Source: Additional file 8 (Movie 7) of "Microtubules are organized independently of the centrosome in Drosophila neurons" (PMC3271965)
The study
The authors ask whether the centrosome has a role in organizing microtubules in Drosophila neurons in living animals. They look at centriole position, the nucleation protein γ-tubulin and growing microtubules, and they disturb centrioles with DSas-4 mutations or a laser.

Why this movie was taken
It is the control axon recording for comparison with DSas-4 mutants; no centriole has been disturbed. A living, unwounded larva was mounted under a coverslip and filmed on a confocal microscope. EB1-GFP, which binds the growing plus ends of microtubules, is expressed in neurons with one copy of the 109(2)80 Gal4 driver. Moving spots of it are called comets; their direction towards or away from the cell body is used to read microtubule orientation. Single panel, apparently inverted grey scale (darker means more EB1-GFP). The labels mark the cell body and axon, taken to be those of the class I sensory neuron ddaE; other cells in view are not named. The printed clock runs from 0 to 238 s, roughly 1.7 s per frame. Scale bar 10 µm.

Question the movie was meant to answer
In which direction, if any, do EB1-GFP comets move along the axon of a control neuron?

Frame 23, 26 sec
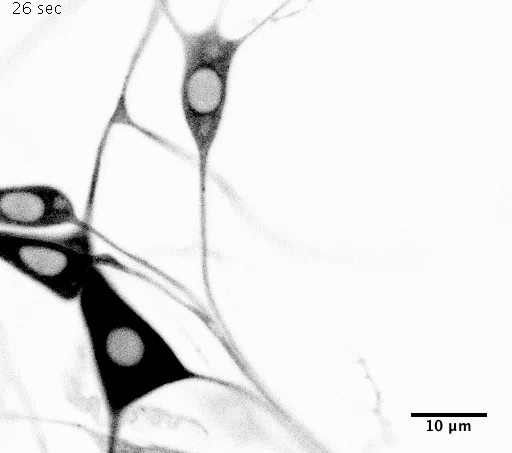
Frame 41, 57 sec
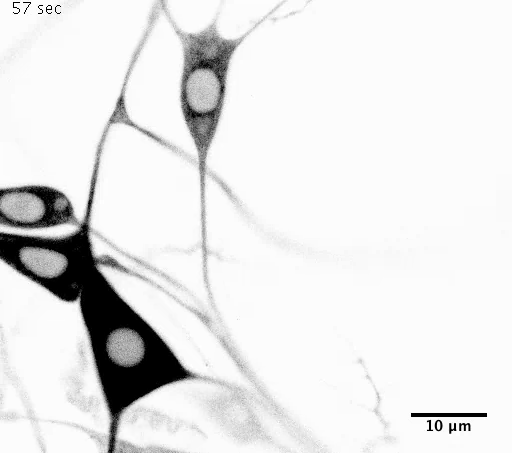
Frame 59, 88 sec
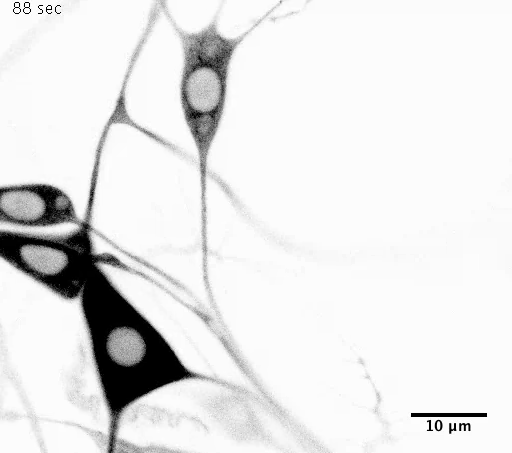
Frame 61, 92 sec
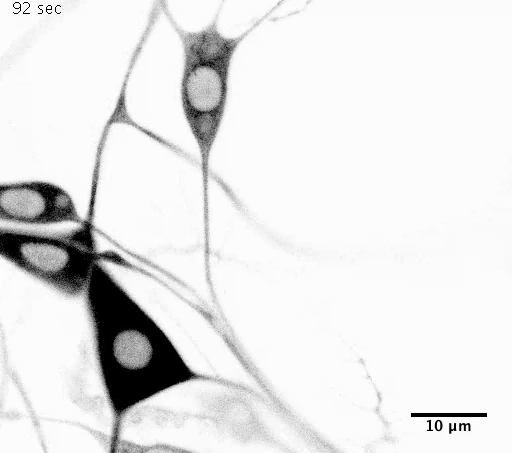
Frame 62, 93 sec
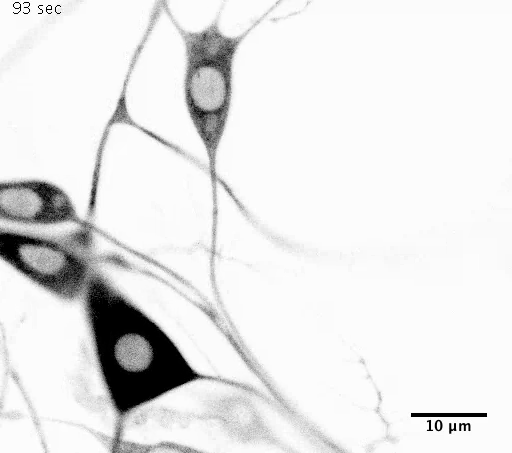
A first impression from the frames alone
Many axonal comets first become visible partway along the axon, and only two are seen leaving the cell body. Seen in the frames: comets are first picked up near 5.5, 4.4, 6, 4, 9, 6, 14.5 and 9.1 µm along the axon (about 3, 21, 78, 148, 179, 195, 195 and 217 s), whereas starts at the cell body are seen only near 111 and 221 s. Inference: plus ends may start inside the axon, by local nucleation, by rescue of shrinking microtubules, or by regrowth of paused ends, with no need for supply from a centrosome in the cell body. That bears directly on the study's question and goes beyond the direction readout. Caveat: the crossing process hides the axon at about 2 to 5 µm, and comets are faint against soluble EB1-GFP, so some could have come from the cell body unseen.

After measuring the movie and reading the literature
Some axon microtubule tips appear partway along
In a living fly sensory axon most growing microtubule tips first become visible partway along rather than at the cell body, but overlapping fibres, movement or faintness could explain nearly all of these starts, and regrowth of long existing microtubules is the ordinary reading of the few that remain.

What the movie cannot show comes first. No comet start here was traced to a proven origin. Nothing marks minus ends or nucleators, and bleaching the proximal axon is not possible in an existing recording. The tests only ask whether a comet was detectable before its first sighting.

The axon is packed with microtubules whose growing ends point away from the cell body. In kymographs of the straightened axon, 10 of 10 main comet tracks move outward, and 9 of 10 first become visible 2.4-12.9 µm along the axon; one is seen leaving the soma, with two fainter ones. The reader's count is therefore broadly right.

The starts are less secure. Seven of the nine are confounded: three lie beside the crossing dendrite, two beside a second fine process the reader did not list, one opens the recording, and one meets a glitch. Searching backward, I and H show signal above the chance limit in longer windows and J reaches it, so some of these probably began earlier. The two starts in clean axon are borderline. E sits at the 91st-94th percentile in longer searches, and K at the 93rd in the short one, perhaps because it parts from neighbouring comet I. The short search recovered only 58% of visible control segments.

The DSas-4 axon is clearer: all 27 test segments were detected. Two of seven tracks, b and f, begin along the axon with no earlier signal above chance in any window, although f follows a movement and b a fall in brightness. Three other tracks have backward signal or focus changes, one begins in dimming axon, and one starts near the soma. With one cell per genotype, no comparison of rates is justified, and DSas-4 neurons often retain a defective centriole.

What switches these few comets on is untested. Regrowth of paused or shrinking ends of long microtubules is the simplest reading. The authors raise that caveat themselves, later work on the same neurons repeats it, and human axons show rescues evenly spread along their length. Nucleation within axons is known in mammals and remains possible.

The paper reports dispersed comet origins in soma and dendrites, and proposes dispersed nucleation sites. Figure 5 uses this movie only for direction. What is left as new is a short list of axonal start points, most of them obscured. The finding is compatible with the paper's conclusion but adds no independent evidence that axonal growth needs no supply from the cell body.

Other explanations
1) Detection limit (crossings, movement, focus, faint comets): a possible explanation for 7 of 9 control starts and favoured for I and H, which show backward signal; not excluded for E and K; weakest for mutant b. About 35% that it explains all starts.
2) Local nucleation in the axon: documented in mammalian axons; no test here separates it from regrowth. About 10%.
3) Short microtubules carried in and then growing: untestable here. About 5%.
4) A working soma centrosome as source: 1 of 10 control tracks and 1 of 7 mutant tracks come from the soma side, but that does not show a centrosomal origin. Seeing similar tracks in DSas-4 does not by itself exclude a centriole, as the mutant neurons often keep a defective one.

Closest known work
Nearest: PMC4962100 (opened, passages): EB-tracked plus ends, rescue and catastrophe uniform along axons of human SH-SY5Y cells; here the same kind of event in a fly axon in vivo, without rates. PMC3271965 (source, opened): dispersed comet origins in soma and dendrites of the same neuron family. PMC7394546 (opened, passages): class I da soma comets from Golgi and non-Golgi sites, 8.4% entering the axon; warns that a start may be regrowth or nucleation. PMC4947180 (opened, passages): gamma-tubulin loss lowers axonal comet density in mammalian neurons. PMC9550224 (opened, passages): Drosophila axonal EB1 growth and catastrophe in culture. PMC8284659: abstract only. Left as new: only a list of start positions in one control and one DSas-4 axon.

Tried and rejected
A start hot spot (H and J at 12.8-12.9 µm): rejected, it coincides with a second crossing process. First trace jumped to the neighbouring nerve; the retrace leaves the axon beyond about 22 µm of trace, so only the first ~17 µm of axon was used. First continuation test crashed, redone, then extended to 12 and 20 frames with other tracks masked; this weakened E, H and I as local starts. A faint streak ahead of E (frames 77-84) may be its earlier run; not resolved. Mutant e may be d continued across a jump at frames 77-86; not counted as a clean start. Comparing start rates between genotypes: rejected, one cell each.

